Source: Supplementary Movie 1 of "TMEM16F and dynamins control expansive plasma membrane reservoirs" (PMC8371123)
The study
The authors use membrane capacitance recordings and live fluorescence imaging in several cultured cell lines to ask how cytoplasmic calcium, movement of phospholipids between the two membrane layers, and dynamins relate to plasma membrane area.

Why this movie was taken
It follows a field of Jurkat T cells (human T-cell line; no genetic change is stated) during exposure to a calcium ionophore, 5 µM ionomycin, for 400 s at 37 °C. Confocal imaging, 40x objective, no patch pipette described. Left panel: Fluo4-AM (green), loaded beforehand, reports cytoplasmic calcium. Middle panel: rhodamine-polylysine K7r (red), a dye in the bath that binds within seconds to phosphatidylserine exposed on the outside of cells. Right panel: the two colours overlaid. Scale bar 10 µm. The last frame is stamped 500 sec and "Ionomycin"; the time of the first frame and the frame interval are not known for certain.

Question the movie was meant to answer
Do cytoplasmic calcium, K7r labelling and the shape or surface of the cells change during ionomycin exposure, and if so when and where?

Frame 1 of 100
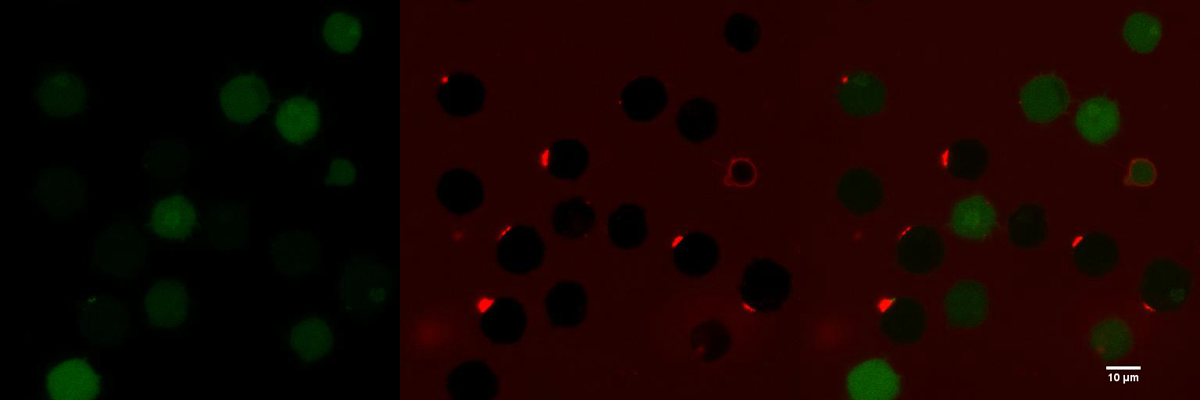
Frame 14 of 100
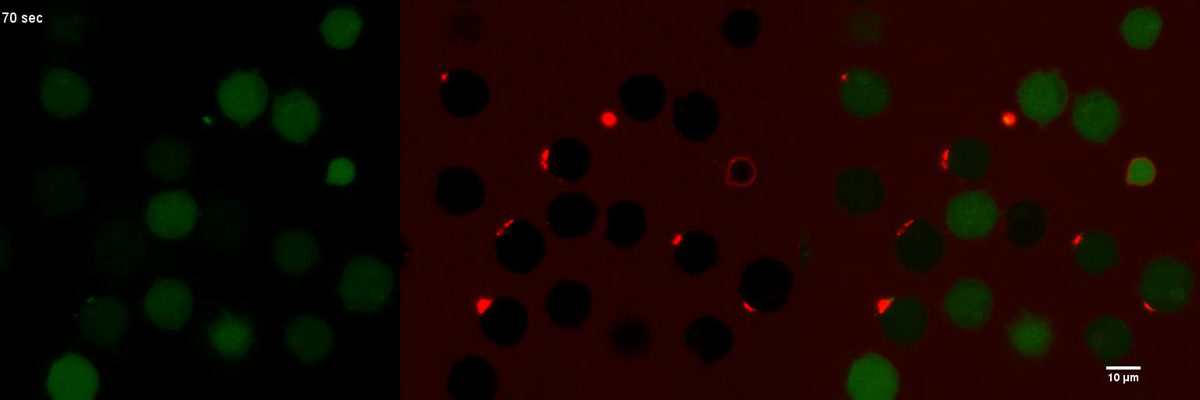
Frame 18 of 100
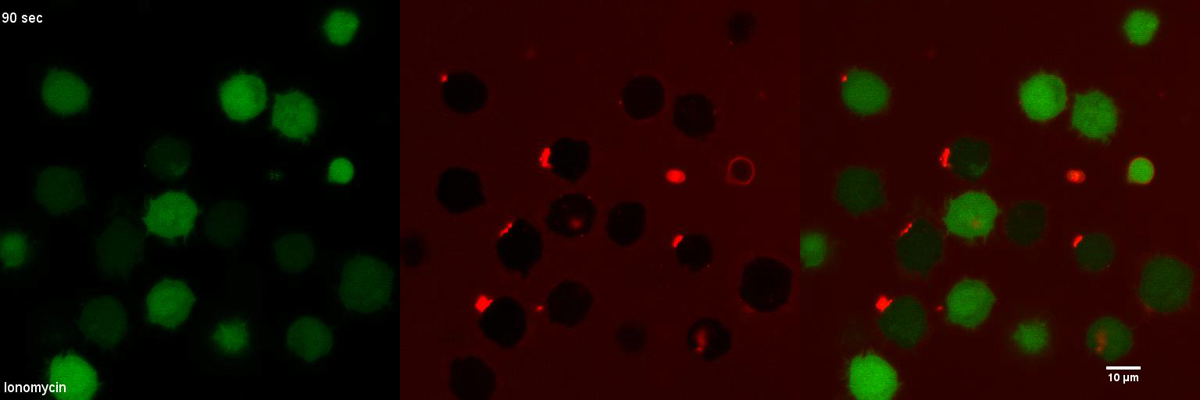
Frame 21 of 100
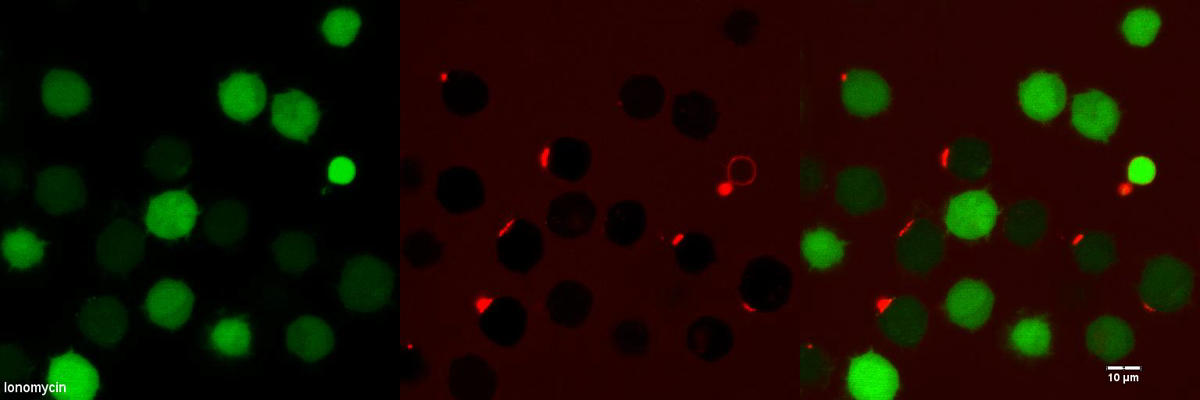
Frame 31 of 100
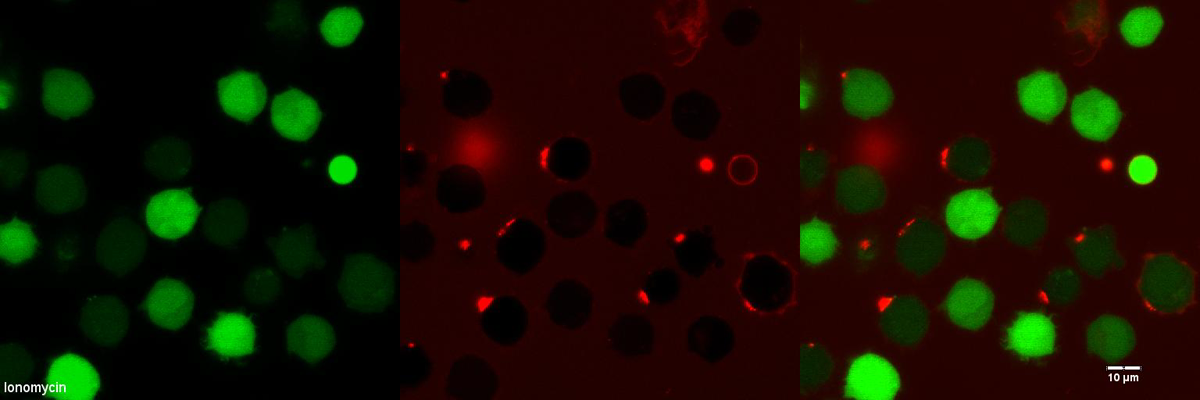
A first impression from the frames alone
Fluo4 brightness does not predict PS exposure; pre-drug Fluo4 drift may predict early scrambling. Frames show dim cells gaining K7r rims from about 135 s, while the spiky cell near the Fluo4 ceiling stays unlabelled until about 295 s. By my earlier notes, the first three cells to label were among the four whose Fluo4 had drifted up most before ionomycin and which gained least afterwards. It is established that TMEM16F opens late after calcium rises. Inference: calcium history, or a slow priming step such as a PIP2 change, channel sensitisation or TMEM16F abundance, may set the lag more than peak calcium does. Uneven dye loading is the main rival explanation, and dye that buffers calcium in heavily loaded cells could itself delay scrambling.

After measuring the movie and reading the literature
Early calcium risers expose phosphatidylserine first
In one field of 15 measurable T cells, three of the four whose calcium signal rose before the ionophore headed the order of phosphatidylserine exposure; a head start in calcium accounts for much of their lead, but neither dye load nor a modest priming effect can be ruled out.

What cannot be tested comes first. One field, without ratiometric calcium, varied dye load, TMEM16F measurement or a replicate movie, cannot establish why cells differ. The two other movies opened hold single cells without Fluo4.

Seen in the pixels: I tracked 17 Jurkat cells at 5 s per frame, 15 of them with a pre-drug baseline. Four of the 15 more than doubled their Fluo4 before the ionomycin stamp and gained least after it. At three of four onset definitions, three of these four head the order of K7r labelling, near frames 28, 32 and 34, one level with another cell at one threshold. At the loosest definition two non-drifters come second and third, probably through glow from a bright body beside them. The fourth drifter blebs and labels weakly; scoring it strictly reduces the correlation to -0.47 and -0.45 (p=0.08, 0.09) at two thresholds.

The first reader's brightness claim is not supported. Bright cells tended to label later (rho=0.64, n=15), though more weakly at some settings. The bright spiky cell is not last: dim cells Q and S label with it or after it. Three of four cells that settled around drug addition labelled late, one did not, so this example is confounded.

My reading, about even odds, is a calcium head start for the four drifters. Their calcium half-rise leads by 4.5 frames and their labelling by 5.9, leaving lags of 97 and 104 s. Evidence against: among the other 11 cells half-rise spans only 1.7 frames while onset spans 10, so calcium timing leaves most of that spread unexplained. In 72 overlapping tests of lag against drift, 19 give p<0.05 in favour of a shorter lag, mostly with the 80 %-rise reference and none with the 20 % reference. Priming is therefore neither shown nor excluded. Dye load is a strong rival because every drifter is dim. Correcting drift for brightness leaves -0.64 (p=0.012), and brightness for drift 0.40 (p=0.16), but 15 cells cannot separate them. PIP2, sensitisation and channel abundance are untested.

The source describes calcium rising before K7r binding, then shedding. Figs 1, 2 and 4, and Supp. Figs 1, 2 and 4 show no per-cell onset. The nearest paper opened, PMC6345885, describes a matching experiment, possibly this recording, with one 45 s lag. What is new is only the per-cell order within this field. Measuring each cell's lag from its own ratiometric calcium rise, at several dye loads, would decide between the readings.

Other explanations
(a) Dye load (bright = more dye = more calcium buffering = later), about 25 %. For: onset vs peak rho=+0.64, n=15; non-drifters +0.58, p=0.06, n=11. All 4 drifters are dim, and drift and peak are correlated (-0.56). Indicators buffer calcium. Against: partial for peak given drift +0.40, p=0.16; for drift given peak -0.64, p=0.012; dim Q and S label late. Needed test (ratiometric imaging at several loads) cannot be run here.
(b) True priming beyond the head start (PIP2, sensitisation, TMEM16F abundance), about 17 %. For: 19 of 72 lag tests, chiefly with the 80 %-rise reference. Against: 0 of 24 with the 20 % reference, and only the median-rim onset separates the groups by permutation. No molecular readout exists here.
(c) Sick or stressed cells. All 4 drifters carry a bright K7r-positive body from the start and G blebs early, but so do B and M, which label at average or late times, and late Q and S. Not decisive.
(d) Drug leak or perfusion front, under 5 %: onset vs x or y near zero, n=15; flat neighbours lie among drifters.
(e) Late settling or attachment: 3 of 4 late settlers label late, 1 does not; confounds the 'bright cell last' example.
(f) Display black level: limits fold values of dim cells, but the offset-independent rise fraction gives rho=-0.74, p=0.002.

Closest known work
PMC6345885 (Bricogne 2019, opened), which the source calls 'our previously published paper': Fig. 3A and Video S6 describe a matching experiment (Jurkat, Fluo4-AM, K7r, 5 µM ionomycin, 400 s, 37 °C), possibly the same recording; pixels not compared. Same: Fluo4 rise, then K7r after 45 s. It also plots Fluo4 vs annexin V by flow cytometry after 15 min, an endpoint. Differs: no per-cell lag, brightness or drift analysis in the parts read. Left as new: only the per-cell order in this one field.
PMC1800305 (opened): calcium indicators act as buffers and alter time course; general theory.
PMC4159566 and PMC6816474 (abstracts only): delayed calcium activation of ANO6; TMEM16F activity after sustained calcium.
Eight searches found no paper on pre-stimulus drift predicting scrambling lag.

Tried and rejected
Four onset definitions, three treatments of ambiguous cell G, three calcium rise references and two baselines (72 overlapping lag tests): sign and significance vary, so no strong lag claim is made. Drift vs onset stays negative in all 12 onset/G settings, with p=0.08-0.09 at two thresholds when G is strict. Peak brightness vs onset is positive in all 12, but not significant in several. Spatial order and cell area: no relation for n=15. Focus as cause of drift: unlikely. Dim-only subset: not significant, n=7. No multiple-testing correction, so p values are descriptive. Fluo4 peak frame tracks K7r onset (rho=0.78), meaning Fluo4 starts falling near scrambling; not pursued. Not runnable here: ratiometric calcium, varied dye load, TMEM16F abundance, replicate fields, TMEM16F-null field.

